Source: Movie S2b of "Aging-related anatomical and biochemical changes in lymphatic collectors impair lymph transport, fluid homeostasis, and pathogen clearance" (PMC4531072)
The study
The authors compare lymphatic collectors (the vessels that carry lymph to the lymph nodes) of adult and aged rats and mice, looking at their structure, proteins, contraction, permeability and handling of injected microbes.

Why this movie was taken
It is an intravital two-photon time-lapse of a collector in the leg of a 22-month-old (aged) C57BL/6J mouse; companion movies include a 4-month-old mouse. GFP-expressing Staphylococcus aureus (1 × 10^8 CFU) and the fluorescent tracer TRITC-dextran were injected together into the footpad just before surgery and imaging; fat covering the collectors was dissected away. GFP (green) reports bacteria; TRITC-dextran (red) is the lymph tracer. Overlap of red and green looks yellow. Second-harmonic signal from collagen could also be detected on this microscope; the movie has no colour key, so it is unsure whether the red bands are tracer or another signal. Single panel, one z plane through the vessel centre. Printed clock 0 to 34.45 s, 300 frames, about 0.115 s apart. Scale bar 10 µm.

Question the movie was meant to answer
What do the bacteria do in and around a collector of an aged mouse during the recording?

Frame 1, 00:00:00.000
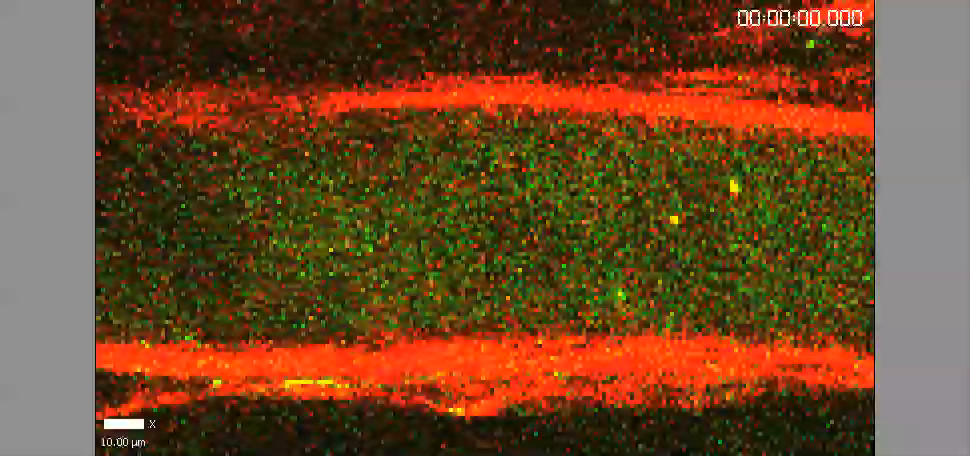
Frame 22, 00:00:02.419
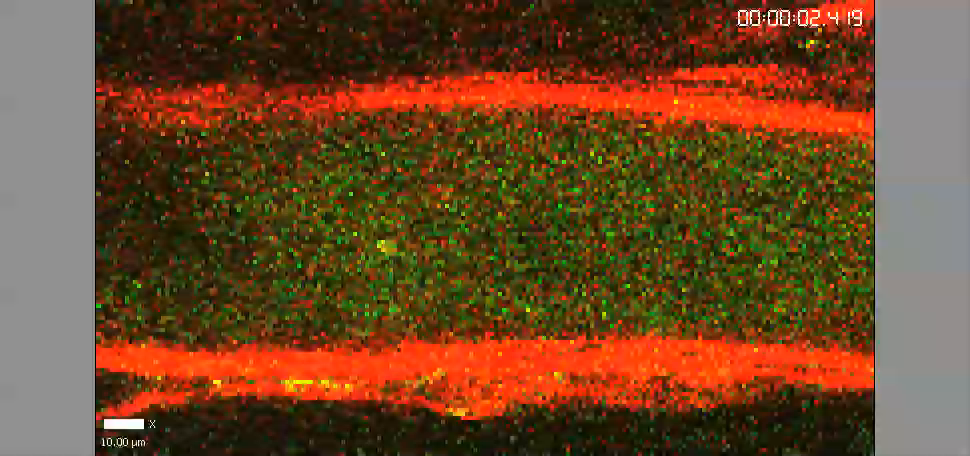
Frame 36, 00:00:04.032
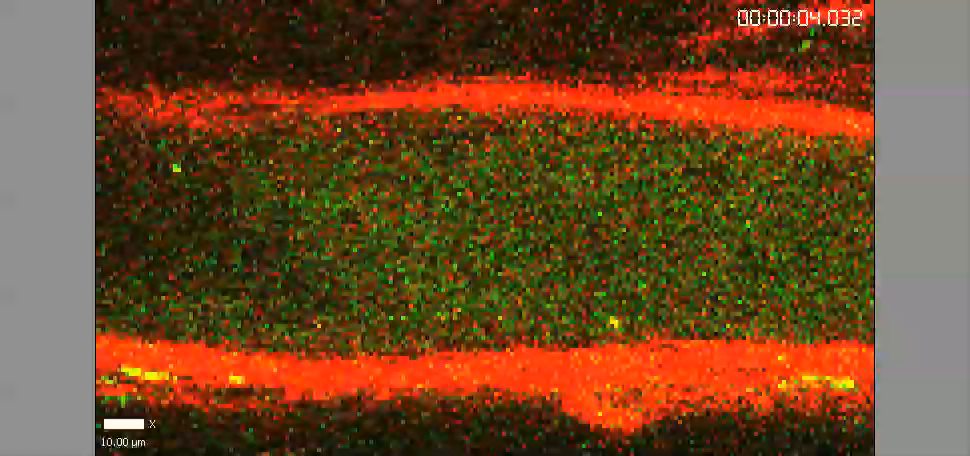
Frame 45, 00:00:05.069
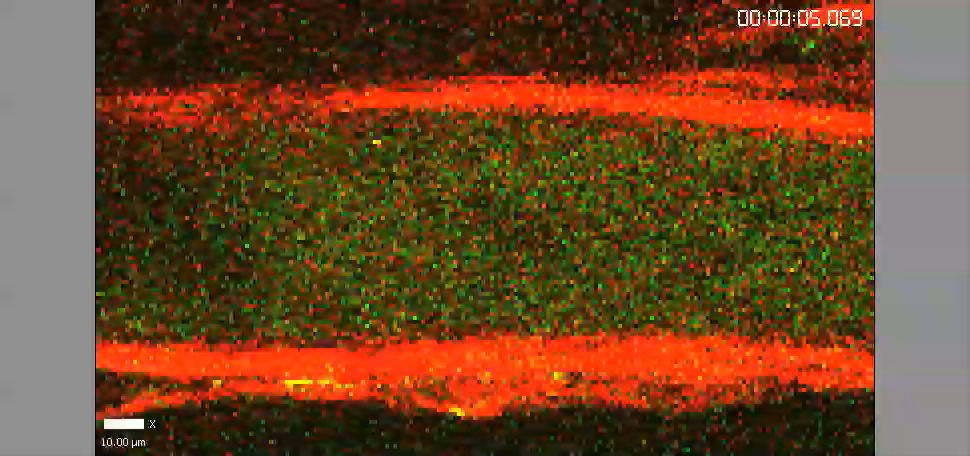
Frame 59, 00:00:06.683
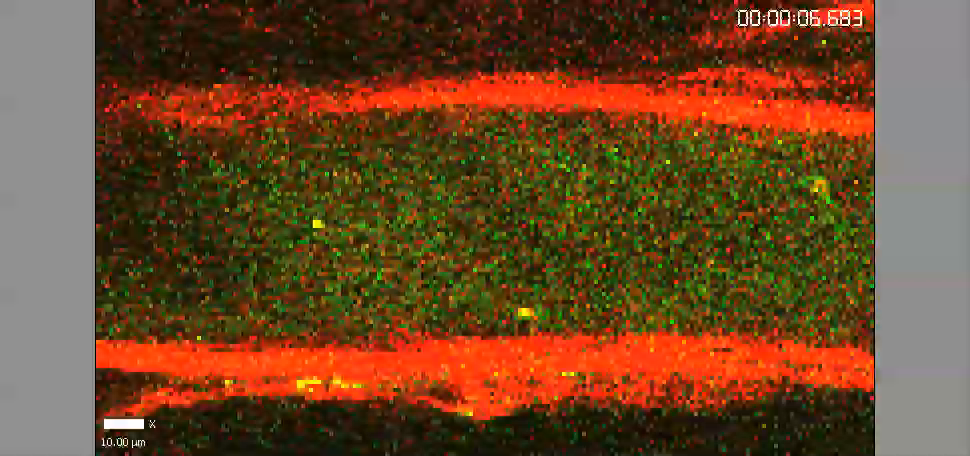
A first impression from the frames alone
Moving cargo and the outer streak are strong in both channels, so they do not look like simple GFP bacteria. Seen: nearly every clear moving particle (for example frames 1, 43, 52, 154, 188, 201, 248, 260) gives strong signal in both the GFP and tracer channels, while the surrounding lymph gives little tracer signal. The outer streak has the same mix. The spot beyond the facing wall is an exception, with the GFP channel stronger. Known: GFP-expressing S. aureus should report mainly in the GFP channel. Inference: the particles could be bacteria or clumps coated with dextran, cells that took up both bacteria and dextran, broadly autofluorescent cells or debris, or bright GFP bleeding through. If part of the cargo is not bacterial, counts of transported or escaped bacteria would be affected. The two mixes in one field also suggest at least two kinds of object.

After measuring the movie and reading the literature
Yellow specks in lymph: probably colour overlap
Nearly all bright specks carried in lymph of one young and one or two old mice appear in both colours of the movies, but the red colour seems to be mainly collagen rather than the lymph tracer, so the yellow does not show that the specks are anything other than glowing bacteria, although no control settles it.

No recording of GFP bacteria without dextran, or of an uninjected mouse, exists on this microscope, so the cause of the yellow colour is untested. What follows separates what is seen from what is inferred.

Seen: specks carried by lymph in the old mouse's collector glow in both colours. Of sightings picked on green, 99% of 307 were red-positive, and of those picked on red, 98% of 175 were green-positive. The colours coincide without offset, and the specks are about 2-3 um across. The same holds in the young mouse (41 of 41 sightings; 86% of 57 by the other test) and in the second old-mouse movie (96% of 112). These are sightings, not separate particles, and the two old-mouse movies may show one site.

The strength of the mix is less certain. Both colours are clipped in 92% of the 222 brightest S2b sightings, where a ratio near one is forced. Clipping is not the whole story: 21 unclipped sightings still have red at 0.74 of green, and 11 little-clipped sightings in the young mouse range from 0.49 to 1.14. That spread counts against a single dye with simple spill. The outer streak lies on a wall already saturated in red, so its mix cannot be measured.

The spot beyond the upper wall is not green-only. It is red-positive, but less so than lumen specks, also when unclipped (0.44 against 0.74). It is one object; the stationary outside pair in S2c is strongly red, though mostly clipped. Two kinds of object are not established or excluded.

Inferred: red is probably not mainly tracer. It is bright in fibrous wall bands and low in the lumen, where green forms the plateau. Collagen, drawn blue, makes similar bands in S3, while in the paper's figures TRITC-dextran fills the lumen in bright red. Some red above background in the lumen means tracer or spill may contribute.

The paper labels bacteria cyan, and white ones are arrowed inside a vessel, so they already occupy several displayed channels. It does not discuss this. Related overlap is known: in lymph-node two-photon images GFP-labelled cells appear in the blue channel and collagen signal in the red, and bleed-through is a common cause of false positives.

I put 60% on GFP bacteria seen through overlapping, partly clipped channels. Dextran-coated bacteria and autofluorescent debris remain possible. The practical point is that colour in these movies cannot be used to classify particles.

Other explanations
Probabilities are judgements. (a) Bacteria coated with or containing TRITC-dextran, ~17%. For: co-injection; lower red in the S2b outside spot; varied ratios; white in-vessel bacteria in Fig S1a. Against: white can be cyan plus tracer background; the S2c outside pair is strongly red (0.84-0.88 in bright bins; mostly clipped, 90% of 587); red does not look like the tracer. (b) Phagocytes carrying bacteria and dextran, ~6%. Against: S2b spots ~2-3 um, and imaging soon after injection; bright granules within an unseen cell would escape this size test. (c) Autofluorescent cells or debris, ~12%. For: all-channel cells are reported; varied ratios. Against: small size for whole cells; no uninjected control. (d) Video compression or chroma smear alone, ~5%. Against: weak R-G noise correlation 0.07-0.12, and red persists in unclipped sightings and large boxes. (e) Sequential-scan motion: unlikely, given zero offset and stationary yellow spots.

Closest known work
Nearest: PMC5540998 (opened in passages): lymph-node two-photon imaging where GFP-labelled cells appear mainly in the blue channel and collagen signal with DsRed in the red channel before unmixing; same kind of overlap, different labels and microscope. PMC6886781 (opened in passages): bleed-through gives false positives, worse in multiphoton; general method. PMC4531072 (source, opened): bacteria cyan or white in figures, yellow in movies, not analysed. PMC3197633 (opened in passages): cells autofluorescent in all channels and a yellow-overlay presumed macrophage (16.7 um) inside a lymphatic; supports a rival. PMC7498588 (opened in passages): extracellular streptococci travel in lymphatics; no channel issue. What is left as new is only the note that it affects these particular movies.

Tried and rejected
Clipping as the sole cause of yellow: rejected, red persists with no or little clipping. A separate green-only population: at >7 sd about 1% of 307 S2b, 14% of 57 S2a and 4% of 112 S2c sightings lacked red; at >8 sd 0, 2 and 0%; the weaker ones may be noise. Red-only: 2% of 175 S2b spots, but 51% of 218 in S2c, where lumen red is uneven. Sorting objects by ratio: limited by clipping and selection. S2a stationary object as a fading ratio: contaminated by adjacent wall and mistracking. S3 as no-TRITC control: displayed green never exceeds 45. First lumen test swamped by wall in frames where the view jumps; 286 of 300 frames kept in a check. S2a spot size (12 components) not used. Particle counts by linking were not attempted.

